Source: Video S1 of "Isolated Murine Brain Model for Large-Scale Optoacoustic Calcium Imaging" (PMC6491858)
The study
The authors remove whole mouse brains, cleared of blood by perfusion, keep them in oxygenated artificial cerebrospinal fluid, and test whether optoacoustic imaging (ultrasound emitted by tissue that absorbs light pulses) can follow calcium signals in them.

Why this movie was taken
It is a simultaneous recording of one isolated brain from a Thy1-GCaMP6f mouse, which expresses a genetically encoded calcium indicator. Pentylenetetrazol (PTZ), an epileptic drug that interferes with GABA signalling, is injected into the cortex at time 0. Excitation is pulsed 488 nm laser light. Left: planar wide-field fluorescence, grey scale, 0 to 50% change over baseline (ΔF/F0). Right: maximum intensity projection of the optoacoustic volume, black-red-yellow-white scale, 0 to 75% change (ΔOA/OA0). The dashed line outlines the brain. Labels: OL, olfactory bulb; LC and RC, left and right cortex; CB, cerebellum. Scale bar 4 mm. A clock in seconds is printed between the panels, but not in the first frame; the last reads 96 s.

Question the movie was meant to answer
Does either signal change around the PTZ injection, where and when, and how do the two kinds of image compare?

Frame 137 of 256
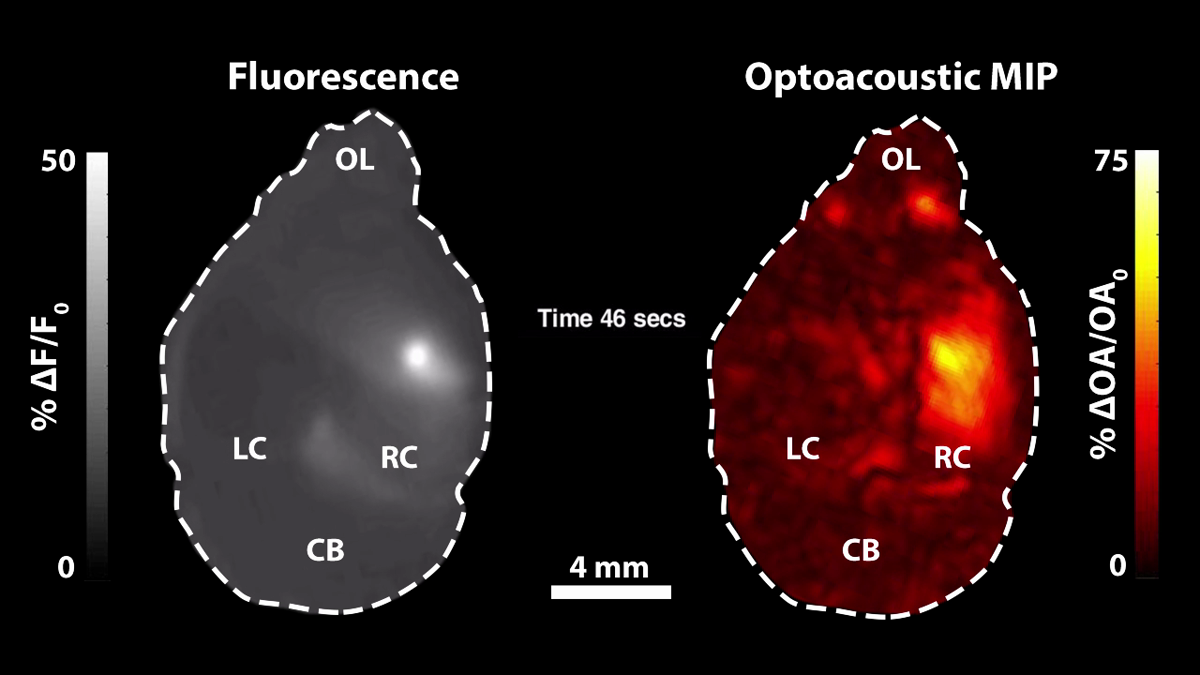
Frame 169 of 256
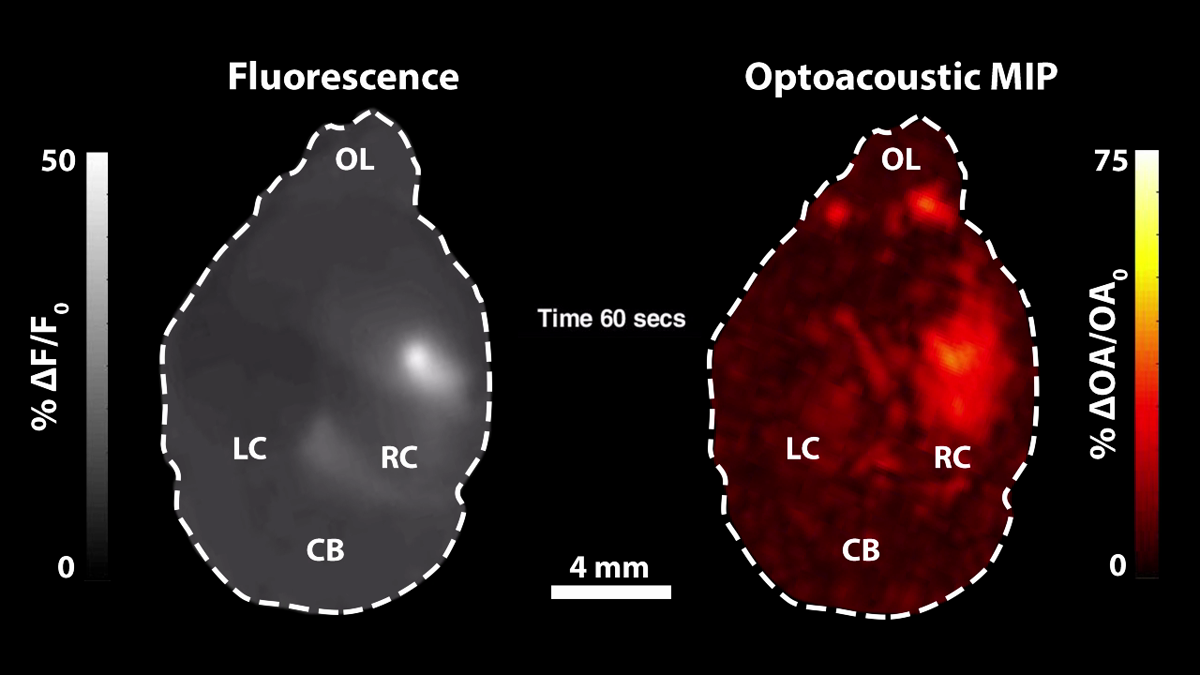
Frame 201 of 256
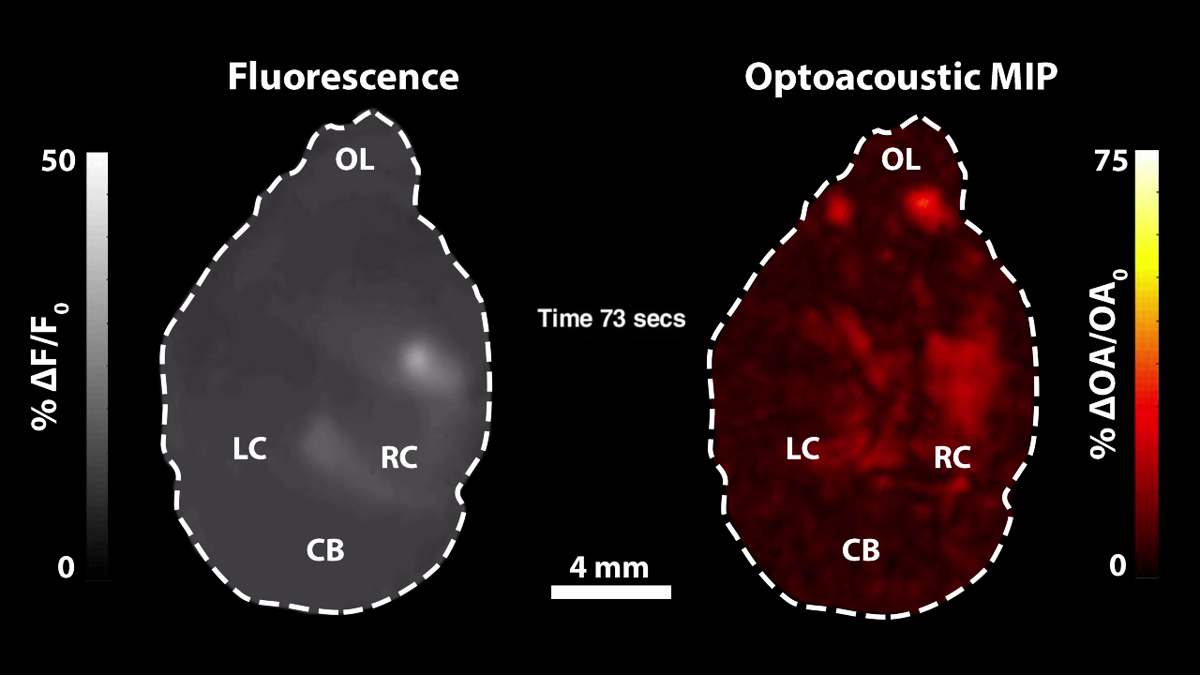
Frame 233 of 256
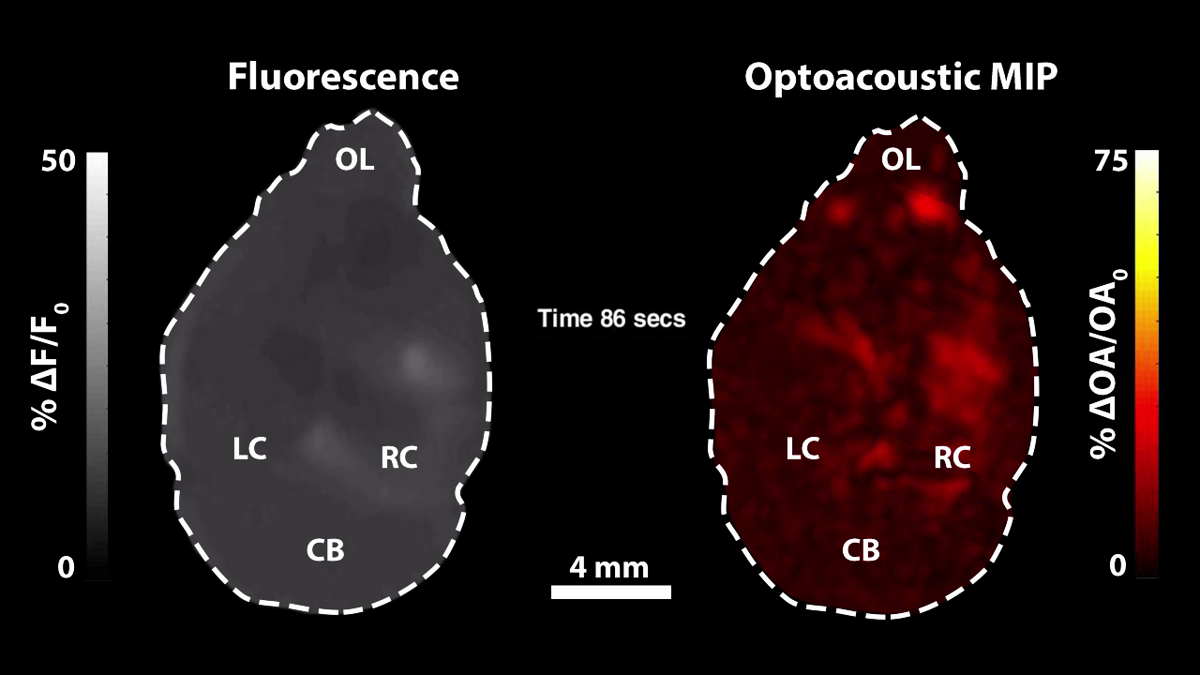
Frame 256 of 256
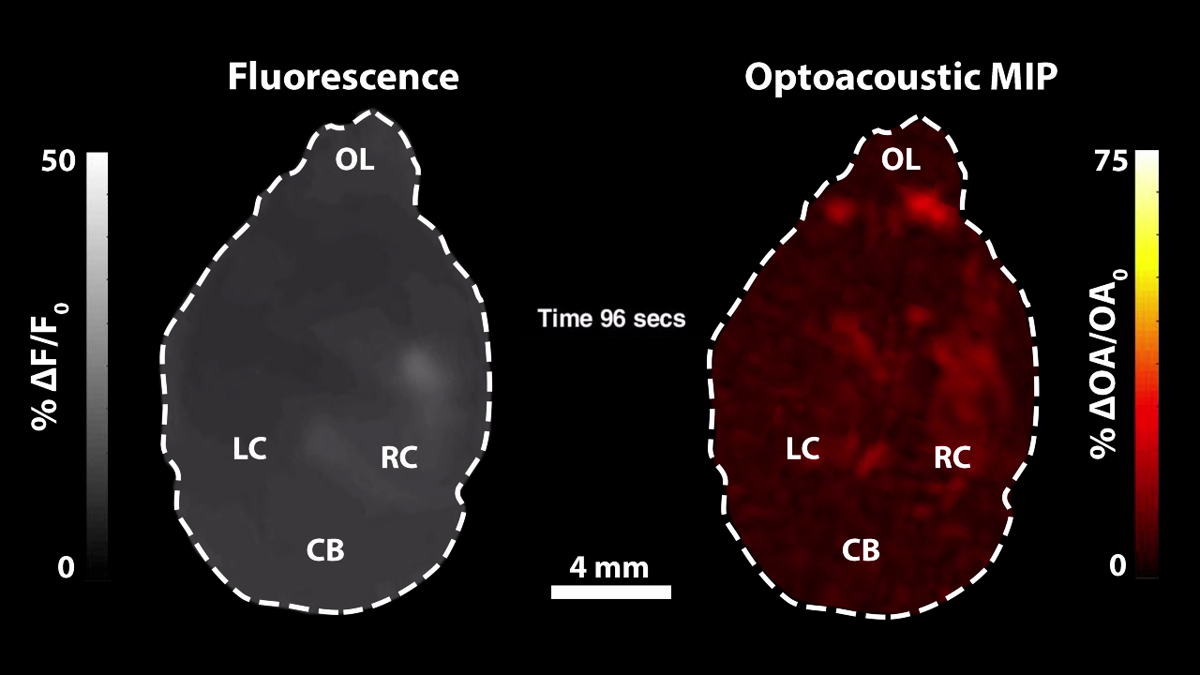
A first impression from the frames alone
A late, reversible second fluorescence event has a different shape from the first response. After fluorescence has fallen to about 20%, a broader glow appears between 87 and 90 s, extends behind the original spot (frames 241-248) and has largely gone by 96 s. It rises in about 2 s, far faster than the first ramp, and is centred in different tissue. This time course is closer to a brief seizure-like burst than anything else in the fluorescence panel. Optoacoustics shows no clear counterpart, which would fit a shallow, small signal below its fluctuation, or a focus or movement change seen only by the camera.

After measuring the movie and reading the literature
Late glow beside drug site echoes earlier flash
In one recording of an isolated mouse brain, cortex about 1.3 mm behind the injection site of a seizure-causing drug brightened within a few seconds at about 90 seconds, in much the same patch that had brightened once before at 16 to 21 seconds; the cause was not tested, and the second imaging method shows no matching rise.

Three tests that would show whether this glow is neural cannot be run: there is no electrode in this brain, no calcium-insensitive channel and no second movie. The one that could be run, a matching optoacoustic rise, came out against: -0.6% with a null spread of 1.4% at 1.5 mm, where the main response reached about +17%.

What is seen is solid but small. PTZ in the cortex of an isolated GCaMP6f brain gives a slow glow at the injection site that peaks near 51 s and fades. From about 88 s the cortex behind it brightens, reaching a plateau by about 90 s. At 1.5 mm the signal climbs from 9 to 34 grey levels against frame noise of about 4, the largest onset step there in the whole movie; three remote points show nothing comparable. The patch is centred 1.35 mm behind the spot and covers 2.9 mm2. Tissue displacement explains under 2% of it.

The first reader's account needs three changes. About half of the posterior rise remains when the movie ends; only the spot and its lateral and medial neighbours recover. The tissue is not new, as it joined the main response a few seconds late. And there is a precedent: at 16-21 s a similar patch brightened briefly while the injection spot was turning from dark to bright. The centroids are 0.2 mm apart. Map correlation is 0.58-0.89, falling to 0.39-0.77 once the main response is removed, so the two events overlap but I do not call them identical. That makes 2 brief events in 1 brain, the first beginning while the injection label is still shown.

The best explanation is recurring local calcium activity in cortex bordering the drug, as seen after focal GABA-A block in awake mice (Rossi 2017). I put it at about 55%. A surface fluid, drug or mechanical effect is the main rival, at about 23%, favoured by the camera-only signal and incomplete decay. Classical spreading depolarization should be much slower. Apparent spread from the lateral edge backwards rests on a few frames and one common jump, so no wave or speed is claimed.

The authors already plot a late rebound: Fig 7F dips and recovers by about 4% near 104 s, and the movie's spot trace fits it with a 12 s clock offset. The passages and legends I read do not comment on it, and Fig 7L shows no clear counterpart. What remains new is the off-centre patch and its earlier twin in a single excised brain: a new case of a familiar kind, pending the other three PTZ brains.

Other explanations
1. Drug, fluid, superfusion or mechanical/needle effect at the surface: about 23%. For: camera-only signal; incomplete decay; the early twin starts during the marked injection; ACSF is pumped past the brain (Fig 5). Against: rim and presumed needle-edge points change by about 3 grey levels or less at the late event; no manipulation is marked.
2. Movement or focus: about 7%. For: one-channel wide field. Against: midline shifts 0.28 px or less; shift model explains 0.01%, shift+blur+gain 1.9% of the map. A purely local surface deformation is not excluded.
3. Spreading depolarization or injury calcium: about 10%. For: excised bloodless cortex, slow decay. Against: 1.5-2 mm lights within about 1-2 s, v 2-9 mm/min (PMC5602748, abstract only).
4. Flicker or compression: about 5%. For: brain-wide flicker and a common jump at frame 240. Against: local after reference subtraction, more than 10 frames long; Fig 7F has a matching bump. Title text gave no sign of an encoder refresh, but static text is a weak test.

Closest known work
Nearest opened: PMC5550430 Rossi 2017 (passages). Same: focal GABA-A block, wide-field GCaMP, repeated local events beside the drug site. Differs: awake mouse, LFP, many events, 94% starting in V1 close to the pipette, seizures spreading at 0.48 mm/s. Left as new: only that a similar-looking pair of events appears in one excised brain, off-centre from the deposit and without optoacoustic match.
PMC6491858 (source, opened): plots the late rebound, not its shape or the early twin.
PMC8343016 (opened, passages): in vivo 4-AP seizures, GCaMP6f, onset areas averaging 1.2 mm2 awake and 2.6 mm2 anaesthetised, similar to this patch.
PMC4316705 (opened, passages): caged 4-AP interictal and ictal events in mouse cortex, in vivo.
Abstracts only: PMC8813051 (human interictal discharges follow ictal paths), PMC6424556 (recurrent PTZ events, zebrafish GCaMP), PMC7870799 (isolated guinea pig brain, bicuculline), PMC5604087 (spontaneous epileptiform events in some GCaMP6 lines, not tested for here).

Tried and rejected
Registration and shift/blur/gain models: movement does not make the glow. Rim and needle-edge traces: no coincident step. Optoacoustic test by display units and by colour bar: no rise; this counts against the neuronal reading. Same-lag differences without flank correction: dominated by the main response (up to 21.7), so not usable as a noise level. Transient scan: the main response's peak at frames 157-163 scores above the late event, because the late event does not fully decay; a left frontal rise near frames 77-97 and a left-rim peak near frame 37 also occur and were not pursued. Stereotyped footprint as a strong claim: narrowed to overlap (partial r 0.39-0.77). Propagation speed: dropped. Stretching Fig 7F to the movie: a plain 12 s offset fits better.

